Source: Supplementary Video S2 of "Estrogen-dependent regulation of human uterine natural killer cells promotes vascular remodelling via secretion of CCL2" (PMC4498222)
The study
The authors isolate uterine natural killer (uNK) cells from human first trimester decidua (8–12 weeks' gestation; CD3 depletion, then CD56 positive selection with magnetic beads) and test whether estrogens act directly on these cells, looking at their motility, gene expression, secreted factors and influence on endometrial endothelial cells.

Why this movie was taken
It is the estradiol (E2, 10^-8 M) condition of a chemokinesis (non-directed movement) assay; Supplementary Video S1 is the vehicle (DMSO) control. The uNK cells are suspended in a collagen gel in an Ibidi µ-Slide Chemotaxis 3D chamber, with serum-free, phenol red-free RPMI 1640 medium in both reservoirs. Single greyscale panel from an Axiovert 200 inverted microscope, 37°C, 5% CO2; no fluorescent marker is mentioned for this assay. One image every 5 min for 4 h; played at five frames per second. The frames show no clock, label or scale bar. The authors tracked individual cells manually (30 per treatment).

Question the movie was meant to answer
How do uNK cells in a collagen matrix move over 4 h in the presence of E2, and does this differ from vehicle-treated cells?

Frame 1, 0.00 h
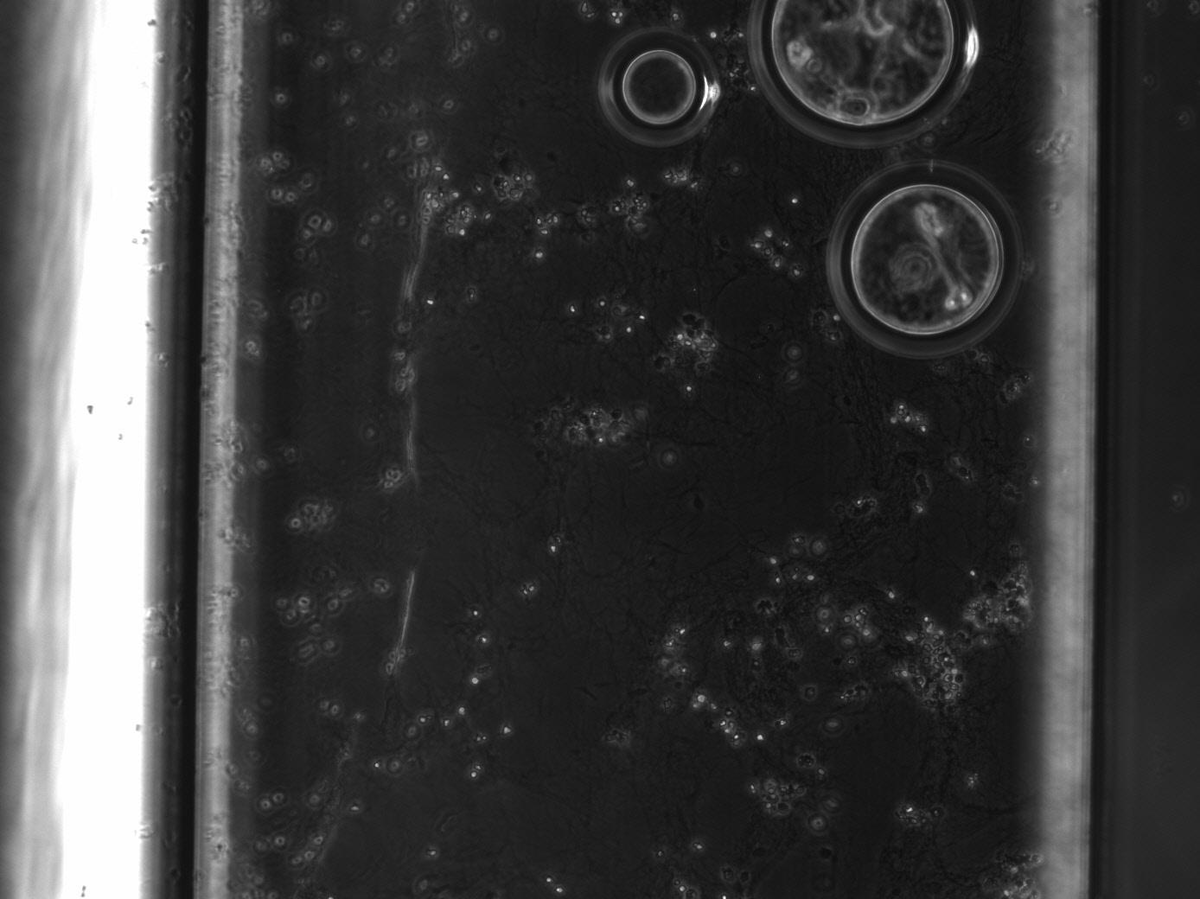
Uterine NK cells, the dominant leukocytes of first-trimester decidua, are here taken out of their tissue and suspended in collagen, a simple stand-in for the stroma they cross to gather around remodelling spiral arteries. In other lymphocytes, movement through such a matrix is amoeboid: actin pushes out a leading edge, myosin contracts the rear, and the cell squeezes between fibres with little need for strong adhesion. Human uNK cells were first described as ERβ-positive and lacking full-length ERα, but they also carry ER46, a short ERα isoform at the cell membrane (PMC7105323), so estradiol, which the decidua can also make locally, could act on them directly by either route. With the same medium in both reservoirs, no imposed gradient should steer them, and the test is whether E2 changes how much they move.

At the start, most recognisable cells are small and rounded, with no obvious polarised front and tail at this magnification. They lie singly or in loose clusters between the channel walls, some as defocused rings because they sit at other depths in the gel. The clusters may reflect incomplete dispersal or cell–cell adhesion, and the tiny bright specks may be debris or dying cells. The large circles are probably air bubbles. Rounding suits freshly embedded cells, but one frame cannot show motility or viability.

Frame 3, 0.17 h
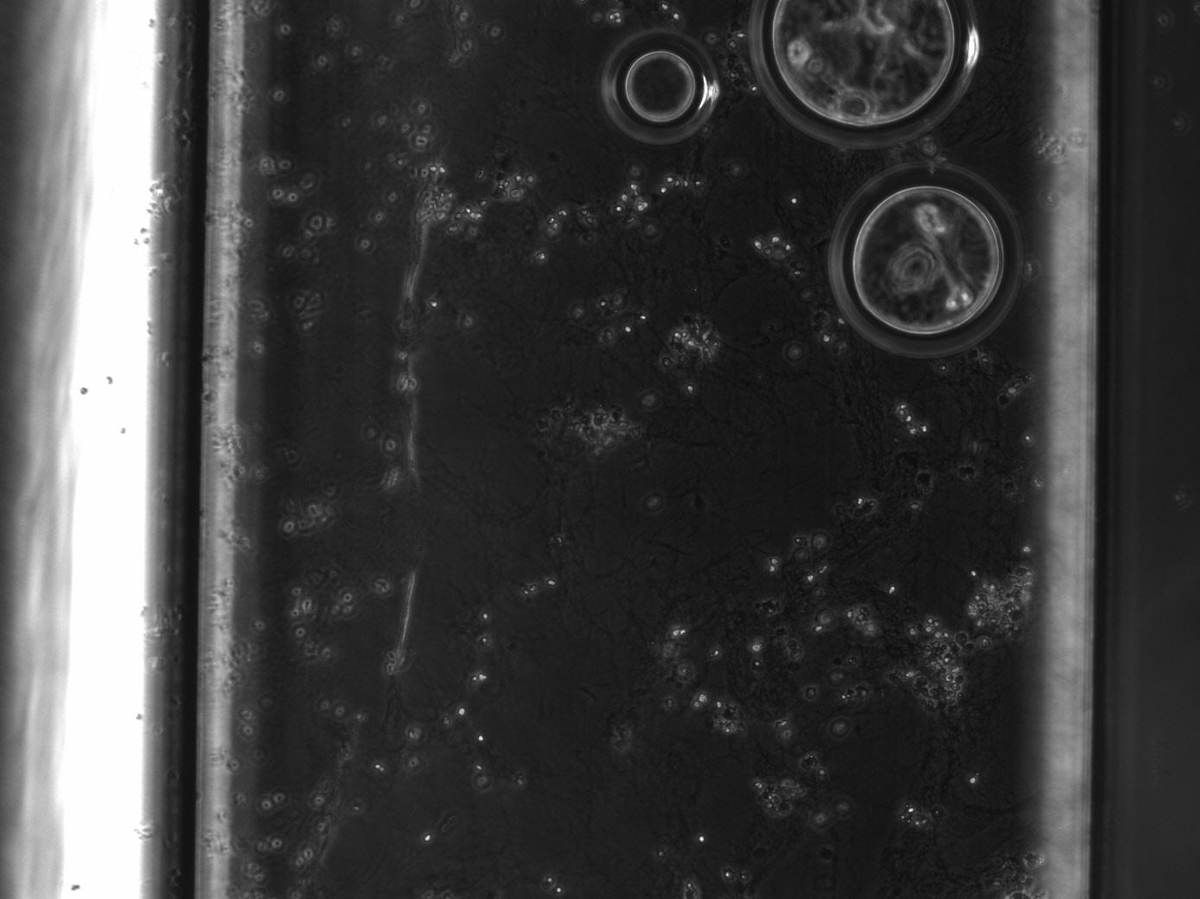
Some uNK cells are already crawling within 10 minutes. One refractile cell in mid-channel advances in two similar steps, covering a few cell diameters in all and ending beside a neighbour. Another cell separates from the cluster at the end of the long strand and moves away by roughly a cell diameter per frame. The strand and many nearby cells hardly shift, so gel drift cannot explain this. Active actomyosin-driven migration probably does, although protrusions are not resolved. That makes debris a poor explanation for at least some of the bright specks, which are probably motile cells.

The cell leaving its cluster suggests that at least some cell–cell contacts are loose. Most clusters stay put, perhaps because their cells are held by adhesion or are not motile. The specks drifting in the reservoir may simply be carried by fluid. Motility this early could be intrinsic or a response to isolation; without the vehicle control it cannot be credited to estradiol.

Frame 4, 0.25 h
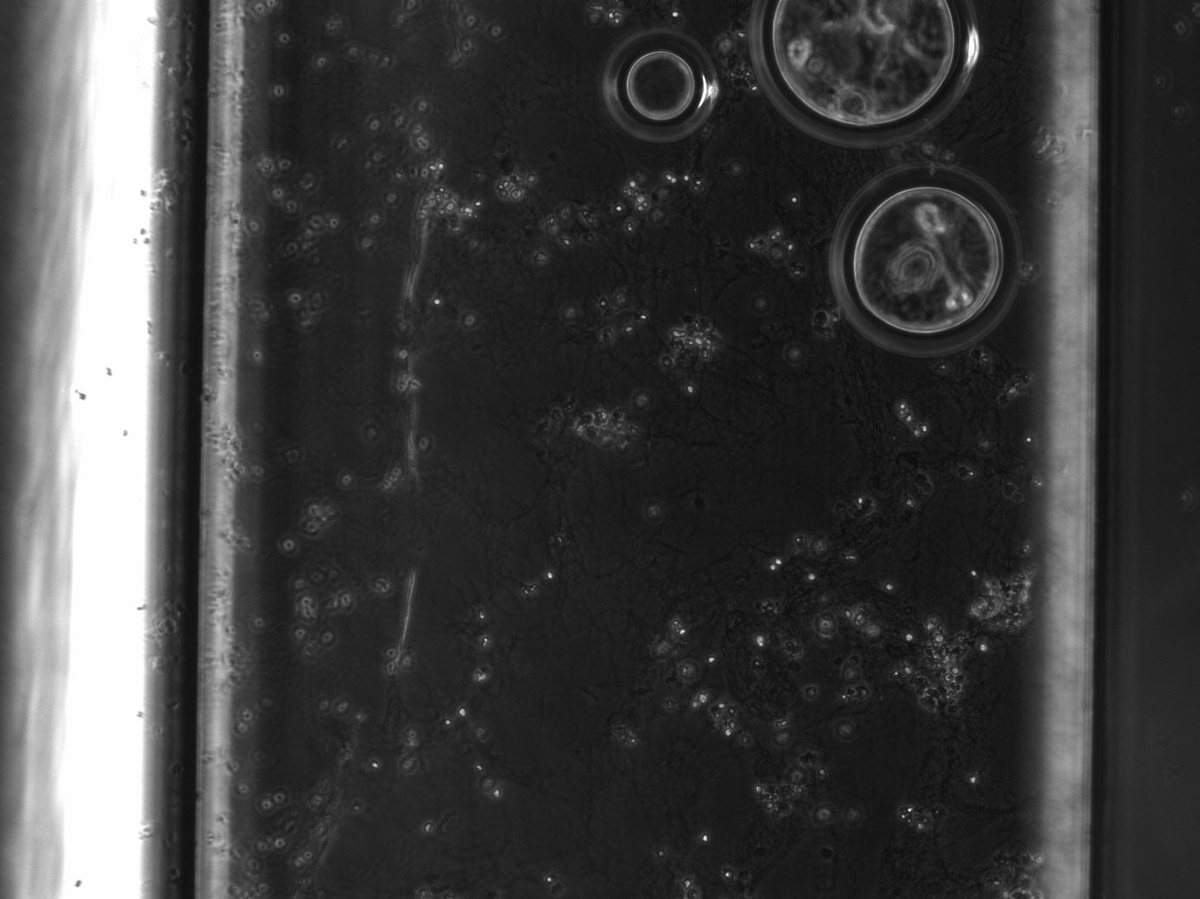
Motility continues, but unevenly. Some uNK cells shift by one to two cell diameters in five minutes, while others, including the pair on the long strand, barely move. If a cell is roughly 8–10 µm wide, that is a few micrometres per minute, plausible for amoeboid lymphocytes in collagen. Near one channel wall, a loose group draws closer together as a cell at its edge ends up about a diameter away. Contacts therefore seem to form and break, probably through weak adhesion.

The cell beside the lower part of the strand is no longer where it was. Rounded cells now lie across the strand and toward the wall, and either could be the same cell, since five-minute sampling leaves identity uncertain. Cells also sharpen or blur, which may reflect movement in depth. The mid-channel cell that had reached a neighbour has almost stopped, consistent with the run-and-pause behaviour of other lymphocytes. No common direction is evident, as expected for chemokinesis, and an estradiol effect remains untested here.

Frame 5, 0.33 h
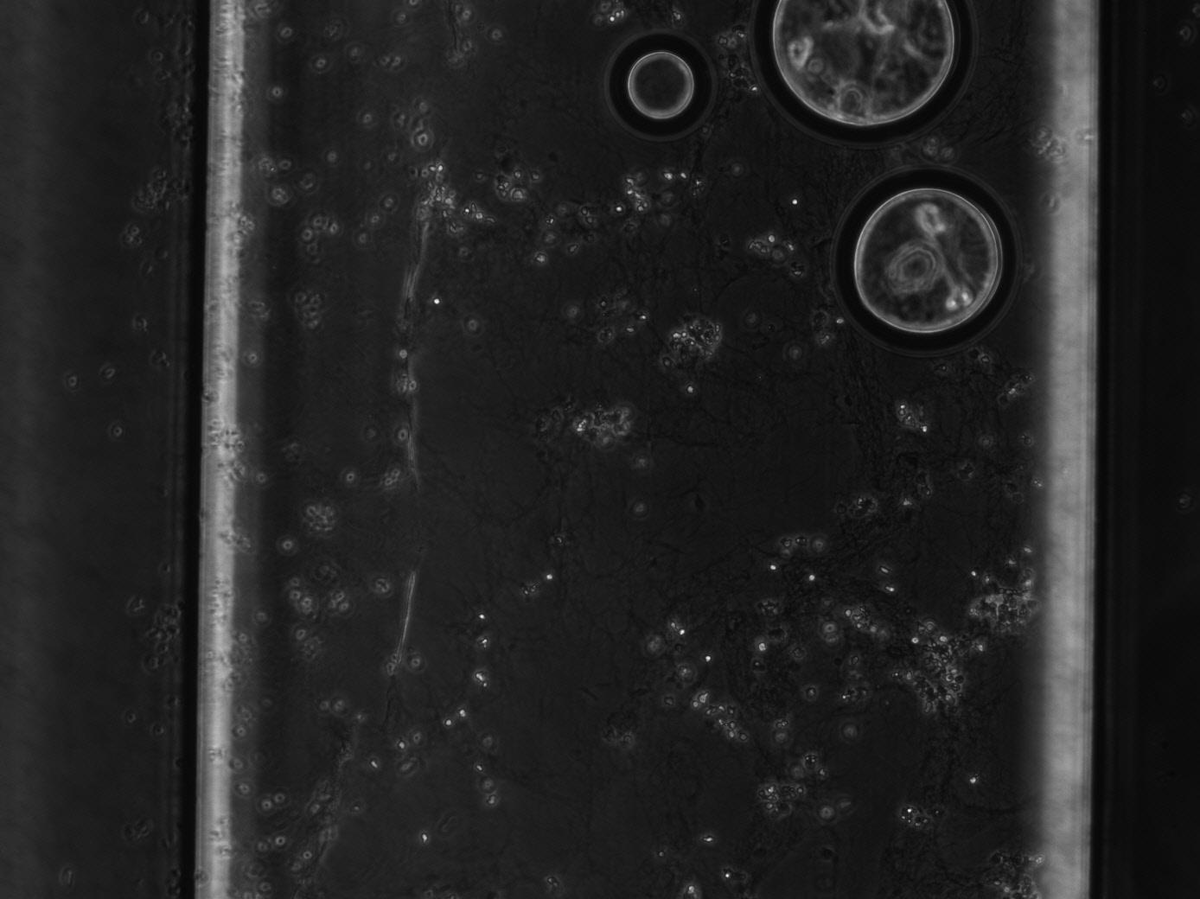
The uNK cells keep crawling and reshuffling their contacts, again as individuals rather than as a stream. A loose group near the channel wall has rounded up into a compact rosette within five minutes. At the lower strand, one of three clustered cells now sits about a diameter off, while the other two stay together at the strand's foot. Higher up, a cell beside the strand is replaced by one on its opposite side. It may have crossed over or under, though identity is uncertain. The strand itself has not moved, so active migration explains this better than gel drift.

Compaction beside dispersal suggests transient adhesions, perhaps through integrins such as LFA-1 binding ICAM-1, as in other lymphocytes; random encounters or a change in depth could also contribute.

With the reservoir glare gone, rounded cells and a cluster are visible beyond the wall, so some specks earlier read as drifting there were probably cells outside the gel, unsuitable for judging migration in collagen.

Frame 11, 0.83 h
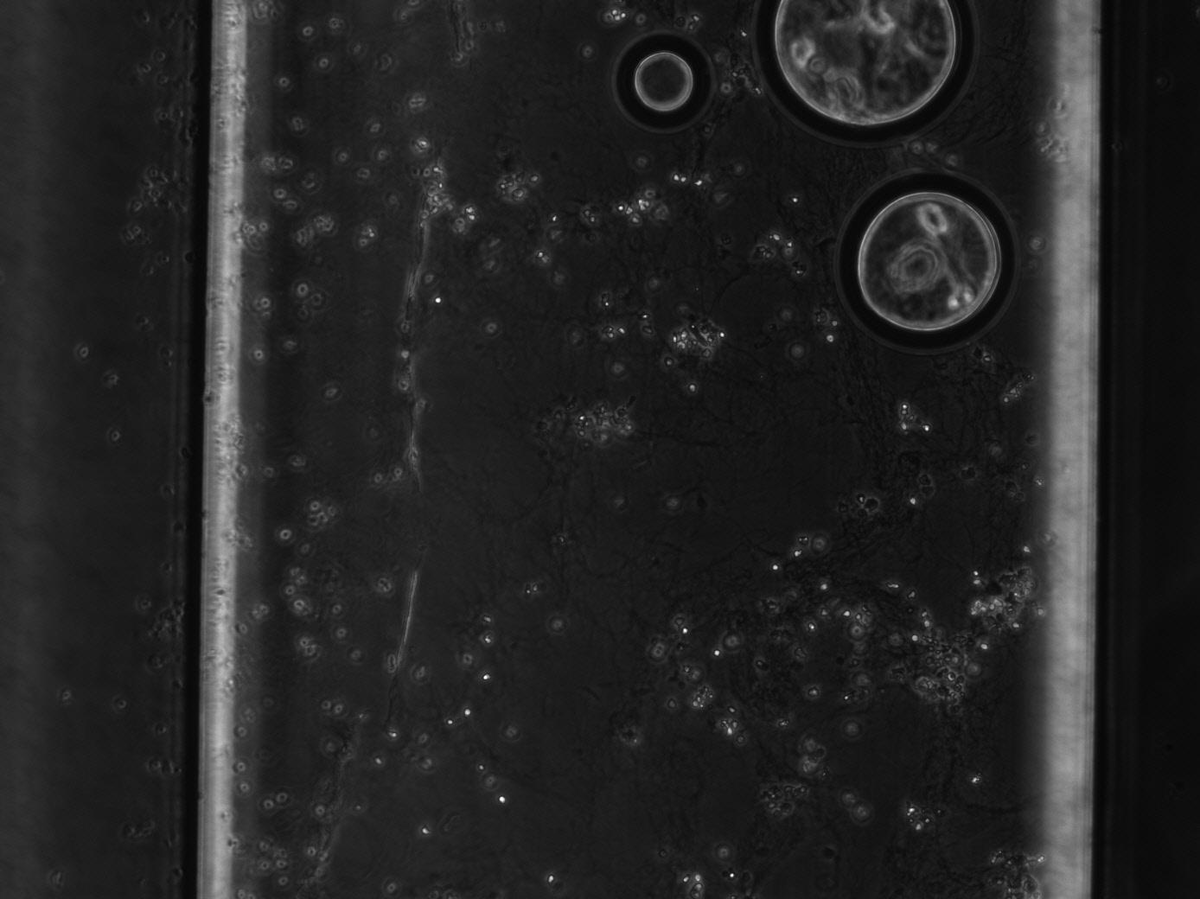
Over the next half hour the uNK cells keep moving, but mostly locally, and many barely travel at all. Two cells on the long strand show a slower mode than the earlier fast steps. One leaves its partner and both slide down the strand by about one to two cell diameters, mainly after 0.6 h, with the lower one ending flattened or stretched near the strand's tip. Their shared path suggests contact guidance, with cells adhering to and following an aligned surface, though two cells could agree by chance.

The rosette near the wall stays in place but loosens into more separate cells, supporting reversible contacts; a focus change could contribute. The mid-channel cell that had paused beside a neighbour is gone from that spot, having moved on or left focus. By contrast, the large clumps and several bright specks, including one beside the strand, remain fixed, so those specks are more likely debris or dead cells than the motile cells I suggested earlier. Such variation is why individual tracks are needed to judge estradiol.

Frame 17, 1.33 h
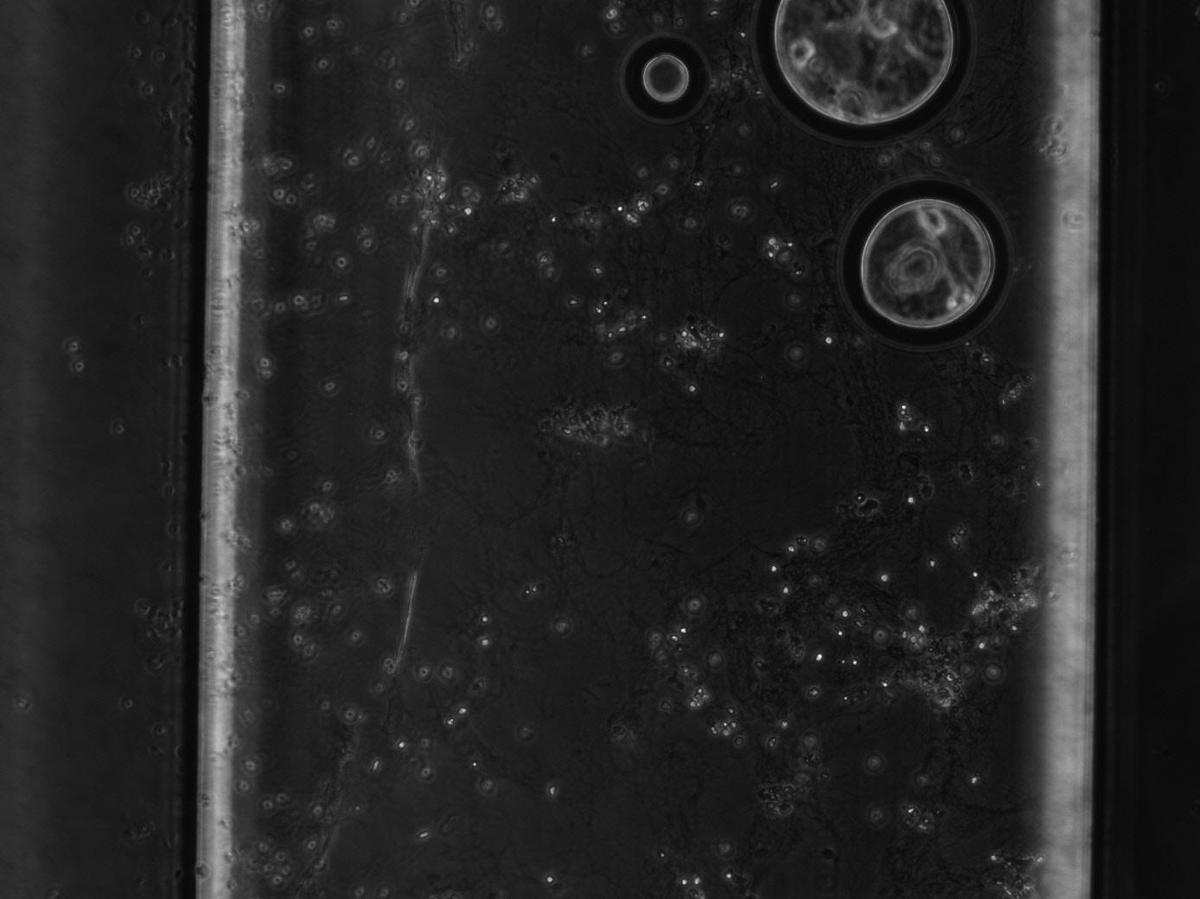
The uNK cells are still mostly remodelling their local neighbourhoods rather than covering distance. Near the wall beside the strand, a close pair and neighbouring cells give way to a loose row of about five, while a group lower down spreads apart. Recruitment and dispersal side by side again suggest weak, reversible contacts. In the open mid-channel, one of two isolated cells shifts by only about a cell diameter; the other leaves its place, possibly toward the nearby clump.

The strand does not hold the two cells that slid along it. The lower one turns back up by 1.0 h, steps off into open gel by about two cell diameters around 1.1–1.2 h, and is back against the strand by 1.33 h; the upper one shuttles within about a diameter of it. Contact guidance, if it acts here, is therefore weak and reversible, probably a brief adhesion to a surface the cell meets by chance.

Bright specks are a mixed group. Below the strand, most of about ten keep their places, but one gives way on the spot to a soft ring and another is gone. A living cell rounding or changing depth could do the first, so brightness is not a viability marker. The shrinking smaller circle fits a dissolving air bubble. None of this yet isolates an estradiol effect.

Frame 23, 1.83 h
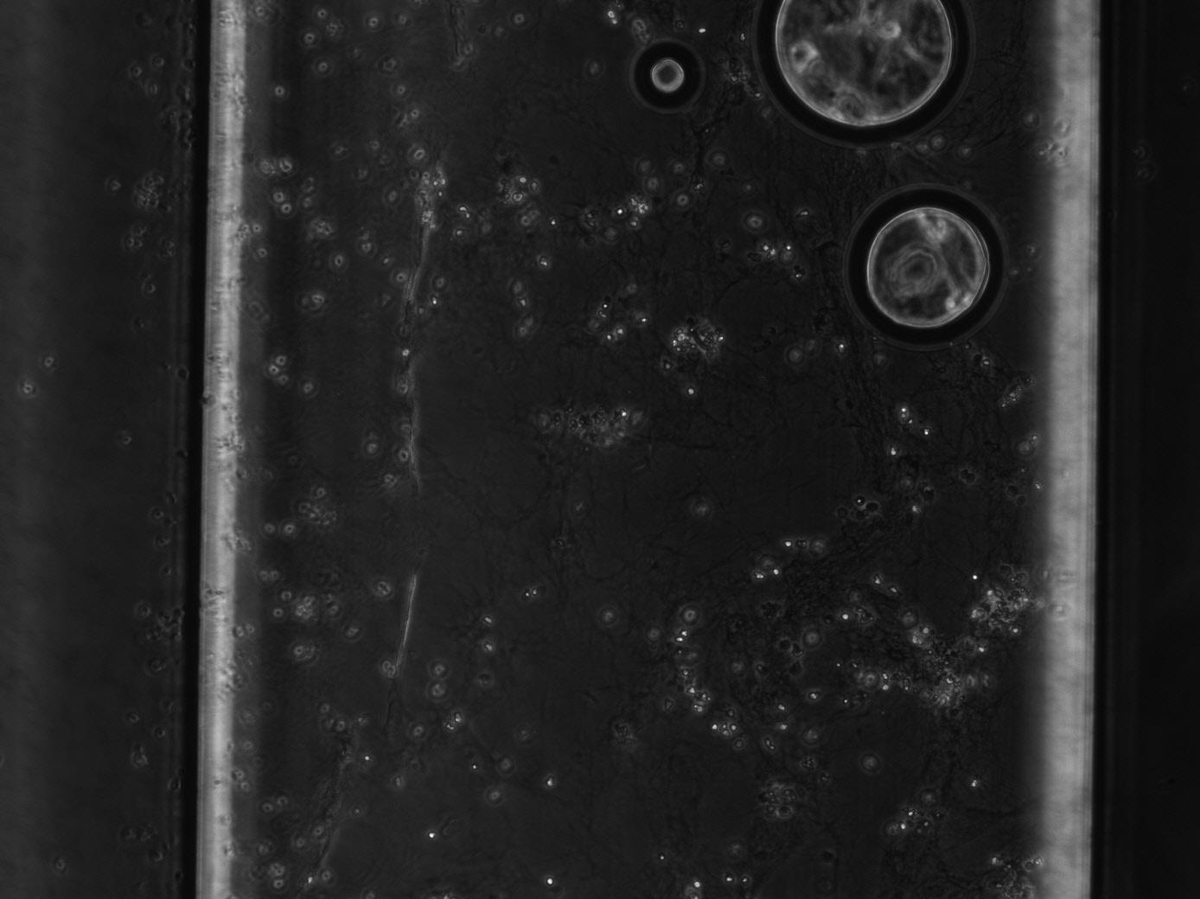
The uNK cells still alternate pauses with short runs, and one bright cell near the row by the wall shows this clearly. It hardly moves from 1.25 to 1.42 h, crosses about four cell diameters of gel in the next ten minutes, and slows as it reaches the strand at 1.67 h. The strand itself stays put, so this is not gel drift. The burst probably reflects transient polarisation of the actomyosin cortex, or a passable gap between collagen fibres; neither is resolved here. It also shows that some bright specks are motile cells.

Other cells move more steadily. One in open gel pauses until 1.50 h and then shifts by about a diameter at each step, with a nearby clump and a solitary cell barely moving. Another crawls four to five diameters from 1.33 h and reaches the end of the elongated mid-channel clump by 1.83 h.

Contacts turn over as before: a compact group below the large bubbles opens into a short row after about 1.6 h, and the row of five beside the wall has broken up. One bright cell near the far wall dims within five minutes without leaving its spot, again suggesting a change in focus or rounding. A pair outside the gel moves away from the wall together, which could be flow or crawling on plastic. Estradiol's contribution remains untested without the vehicle tracks.

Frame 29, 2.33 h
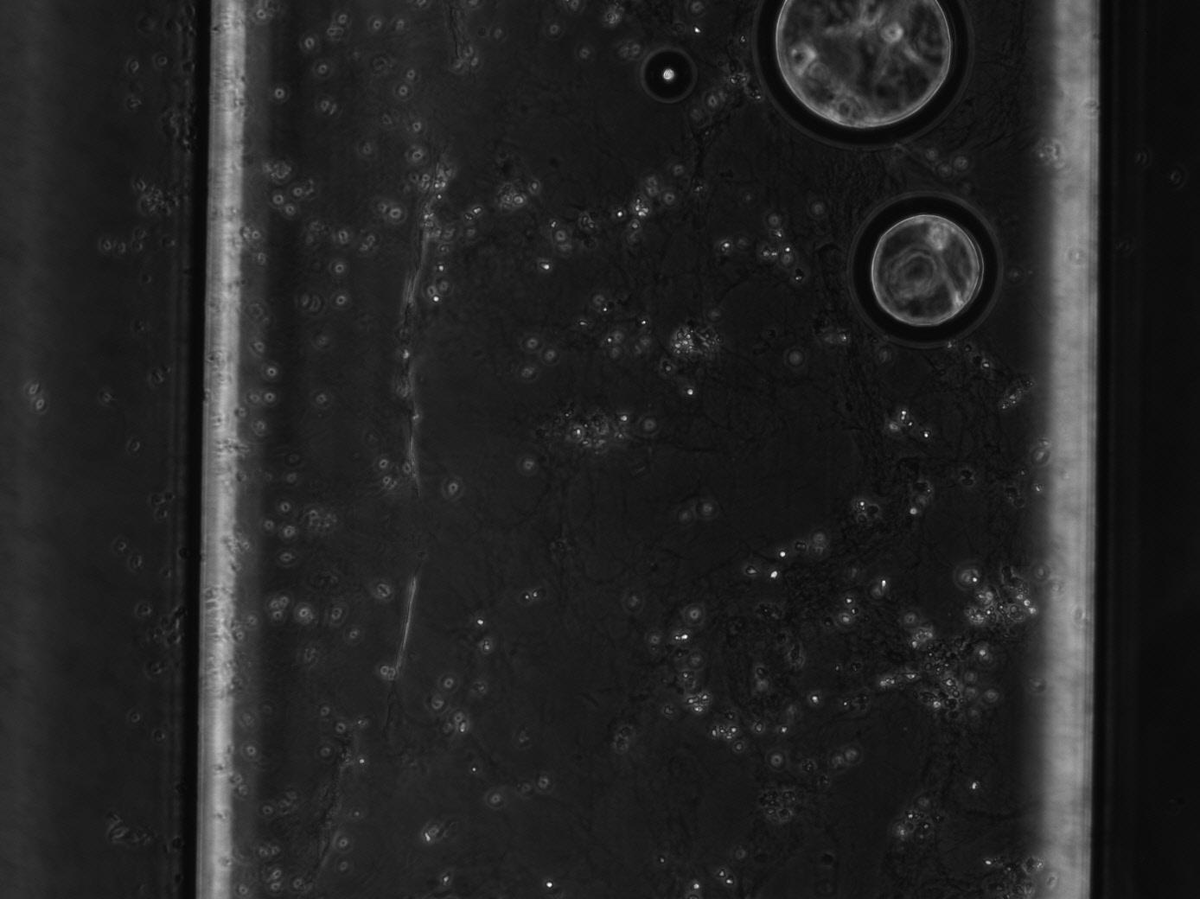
The uNK cells are still crawling, and their contacts clearly run in both directions. Near the large bubbles, a loose row draws into a compact knot by about 2.1 h, holds for roughly five minutes, then spreads out again by 2.33 h. Such rapid reversal favours weak adhesion or chance crowding over a stable synapse-like junction, though movement in depth could exaggerate the tightening.

The cell that had crawled up to the elongated mid-channel clump stays against its end at 1.92 h, moves off by about two diameters around 2.0 h, then stalls nearby. This is probably a brief visit rather than the release of a clump member, although the two cannot be told apart if cells exchanged places while touching. The clump's core barely moves.

A faint cell wanders alone across the open gel below the clump, covering roughly eight to ten diameters between 1.92 and 2.33 h with a sharp turn near 2.0 h, and ends beside the long-isolated cell, which stays still. Its changing path with no cell ahead of it until the end fits random search better than attraction.

The strand and several bright specks remain fixed, so these are local movements rather than gel drift. Cells still take no common direction, and migration persists beyond two hours, but crediting estradiol needs the control tracks.

